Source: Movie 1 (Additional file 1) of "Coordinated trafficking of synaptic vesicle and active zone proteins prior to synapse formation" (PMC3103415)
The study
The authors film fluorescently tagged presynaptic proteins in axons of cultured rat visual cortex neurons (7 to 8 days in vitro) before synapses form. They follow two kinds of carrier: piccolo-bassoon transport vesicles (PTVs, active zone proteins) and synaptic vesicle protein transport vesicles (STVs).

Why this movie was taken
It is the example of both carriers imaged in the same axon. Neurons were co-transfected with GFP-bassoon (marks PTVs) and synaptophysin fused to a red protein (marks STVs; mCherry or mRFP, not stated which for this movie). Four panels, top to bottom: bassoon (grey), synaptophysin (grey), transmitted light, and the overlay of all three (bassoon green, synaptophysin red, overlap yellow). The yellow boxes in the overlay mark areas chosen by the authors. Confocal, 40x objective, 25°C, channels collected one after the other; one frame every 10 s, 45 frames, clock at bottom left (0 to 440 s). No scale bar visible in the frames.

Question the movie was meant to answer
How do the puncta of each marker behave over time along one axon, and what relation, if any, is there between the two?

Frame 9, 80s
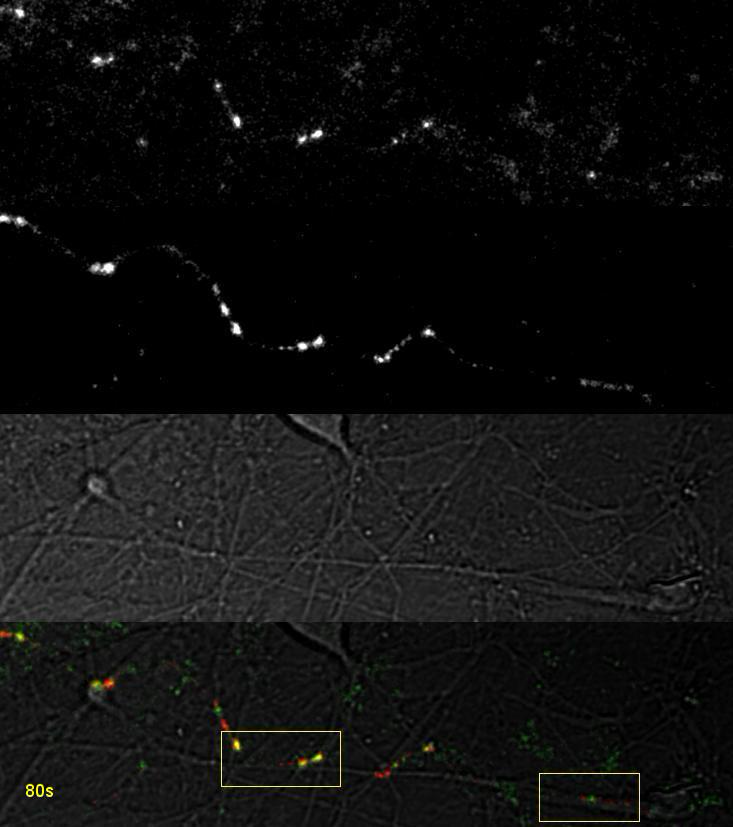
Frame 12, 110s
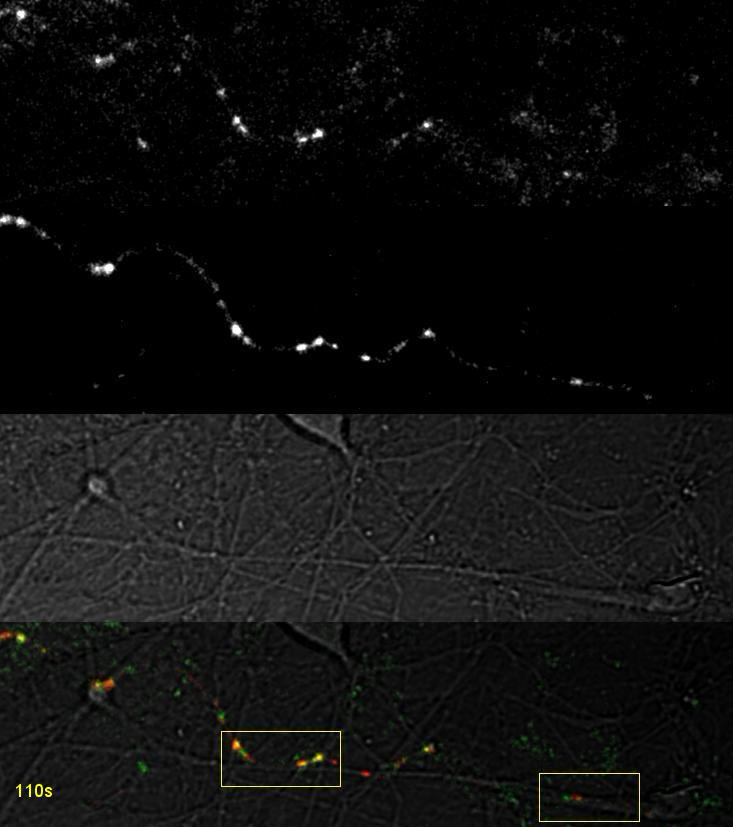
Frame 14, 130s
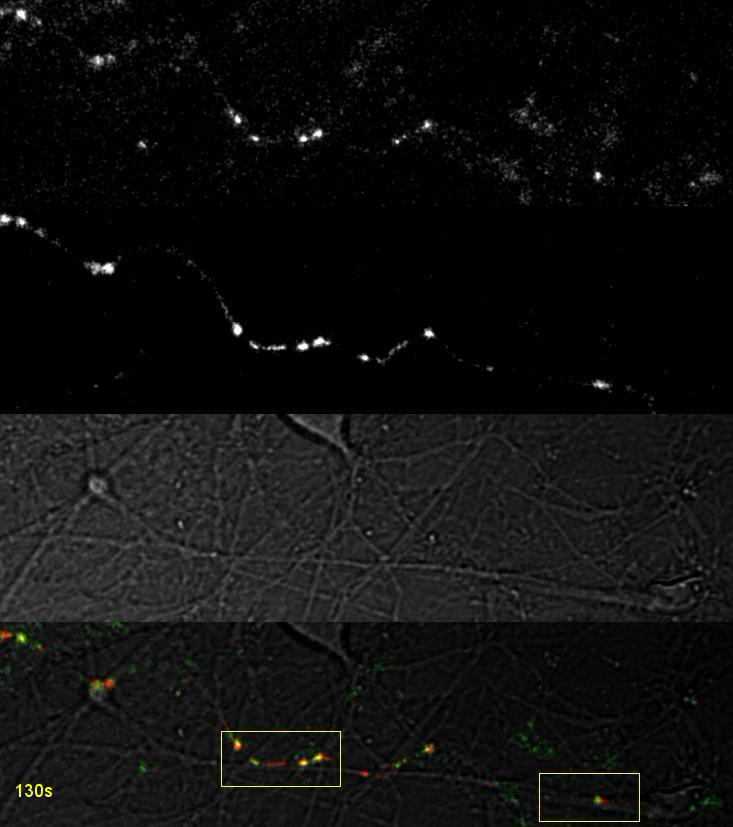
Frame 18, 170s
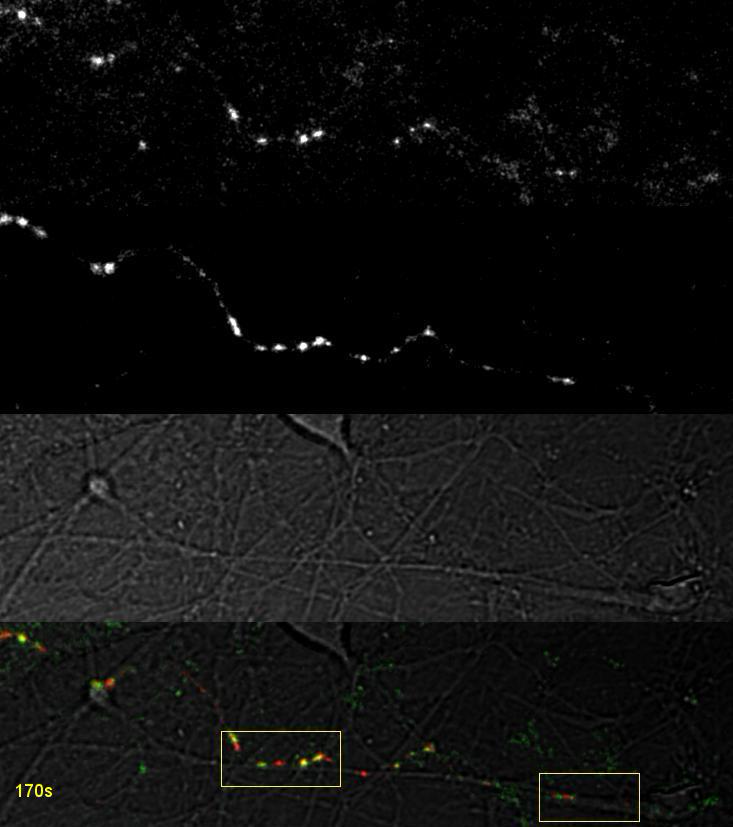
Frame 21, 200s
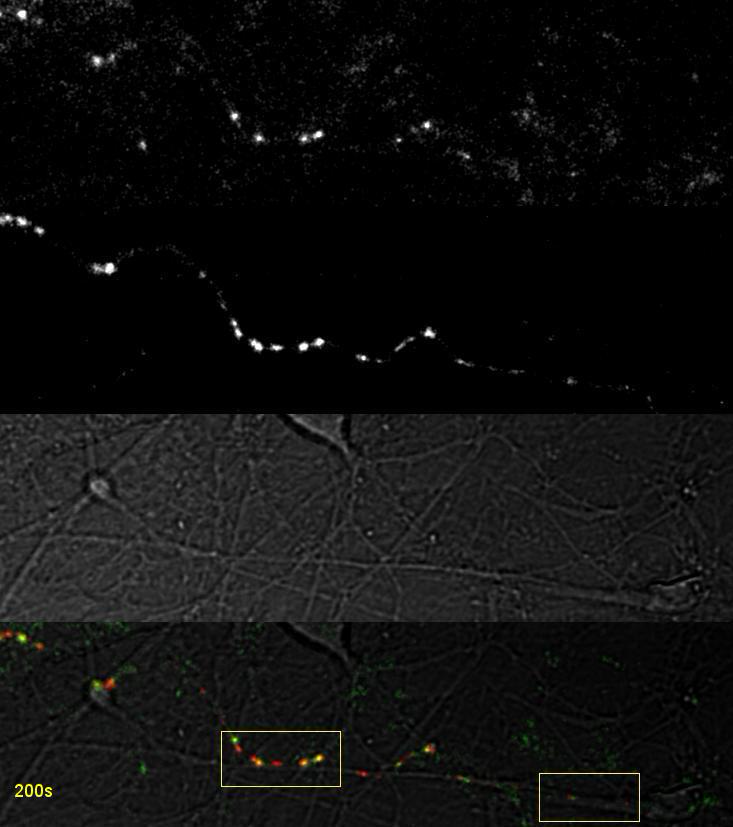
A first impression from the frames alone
PTV and STV material shares successive reversals, and after splitting both parts still carry both markers. Seen: bassoon and synaptophysin advance toward the left box at 80-100 s, go back by 110-130 s, turn again by 150 s, then divide at 170-200 s. The part that runs on and the part that stays both show both markers, and the running part pauses with both until about 230 s. Inference: repeated shared turns on a sparsely loaded stretch are hard to explain by chance meetings. A division that leaves both markers in each part fits a cluster of small carriers, tethered or under shared motor control, better than a single vesicle. The signal is weak, and 10 s sampling hides what happens during each turn.

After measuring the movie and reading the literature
Two mixed cargo clumps may reverse and part
In one event in one young nerve fibre, both kinds of synapse-building material turn round together twice, and what looked like one clump splitting may be two clumps, each probably a mixture, that met, overlapped for about 40 seconds and came apart.

Two limits come first. This is one event in one axon, and the tests that would settle it (both channels together at 1 s, electron microscopy, a second axon) could not be run.

Before synapses form, axons carry active-zone material (bassoon) and vesicle material (synaptophysin) in carriers thought to be distinct. The first reader saw both turn together near the right box and then split with both markers in each part.

The shared turns are real: 2 of 2 in this event. Both markers go left until about 100 s, right until 130-140 s, then left again. Displacements correlate at 0.91; the kymograph correlation is 0.67 unshifted and at most 0.31 at other time shifts, and none of 5,000 frame shuffles matched it. Panels are aligned, neighbouring puncta hold still, and single-marker puncta elsewhere exclude bleed-through.

The split needs rewriting. At 100 s there are already two spots about 20 pixels apart, the left rich in bassoon and the right rich in synaptophysin. They turn within a frame or two, overlap from 120 to 160 s, and are resolved again in bassoon at 170 s. Two packets parting is the simpler reading, at about even odds. Against it, the left spot has synaptophysin in only 2 of 3 frames before the overlap (none at 110 s), and the right spot's bassoon is dim.

The running part is not established as mixed. Its bassoon is plain, but its synaptophysin at 180-190 s is at a level 5% of background windows reach, and two spatial shifts scored higher than the true position. Where it pauses, the main synaptophysin is about 9 pixels away and rises after another synaptophysin punctum nearby disappears.

In the part that stayed, the markers sit 10-15 pixels apart in 7 of 7 frames from 260 to 320 s, then meet again. That argues against one fused vesicle, though it also fits unattached carriers. A tether or shared motor is untested.

The source paper already reports the main point: its legend says the boxes mark carriers moving together, and its text reports both directions, above chance, perhaps in tethered aggregates. I viewed Figures 1, 2, 3 and 7 and could not match this event; Figures 4-6 were read only as legends. Electron microscopy and a review describe multi-vesicle packets. The paper most likely to report dissociation could not be opened.

What remains is one modest example of a known kind: two probably mixed packets turning almost together, overlapping and parting.

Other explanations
1. One cluster divides and both parts keep both markers (first reader). About 25%. For: one overlapping spot in frames 13-17, two bassoon loci in frame 18. Against: two loci already in frame 11; runner's synaptophysin weak. Exchange during overlap is not excluded.
2. Separate, unattached carriers turn together through a common local cue or track geometry. About 20%. For: A and B turn within a frame or two, about 20 px apart; A's synaptophysin is not seen in frame 12; the markers later lie apart; the paper favours a common signal for pausing. Against: co-motion across both turns.
3. One hybrid vesicle or missorted marker for the whole. Under 5%. Against: two loci, unequal composition, later separation. One carrier with both markers inside A or B is not excluded.
4. Artefact or chance. Under 3% for the shared turns: static synaptophysin near 703 stays within about 6 px and the spot at 491 within 1 px. For the runner carrying synaptophysin, and for the source of the synaptophysin where it pauses, chance or a second punctum is a serious rival.

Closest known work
Nearest opened: PMC3103415 (source). Same cells and markers; reports co-movement in both directions, co-pausing, and moving apart. Left as new: in 1 event, shared reversals with two loci that overlap and separate, each probably mixed.
PMC10527734 (review, passages opened): multivesicular transport packets, and AZ/SV co-trafficking as single or multiple carriers. No live splitting in the passages read.
PMC6971973 (passages opened): immunogold EM of 3-6 DIV rat axons; AZ aggregates of 1-2 dense-core plus 4-5 SV-like vesicles, SV-protein aggregates larger. Agrees with mixed packets; fixed tissue.
PMC4049477 (passages opened): STVs and PTVs can be transported together; no packet division in the passages found.
PMC8025234 (abstract opening only): AZ and SV proteins accumulate together at the trans-Golgi in Rab2 mutants.
Wu 2013 Neuron (PMC3898717): likely the closest on dissociation, not in the open collection, so untested.

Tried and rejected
Bleed-through: rejected, single-marker puncta and sequential channels. Axon sliding or drift: whole-image drift about 2 px, static puncta hold still. Panel misregistration: best offset 0,0. Repeated frames: none seen. Intensity conservation across merging and separation: not used, saturated pixels in frames 14-16 and 18. Runner's synaptophysin as proof that both parts are mixed: rejected, near background, and two spatial shifts scored higher than zero. Match to Fig 1A: looked similar in part, but speed and timing do not fit by eye; not quantified. Micrometres: no scale.

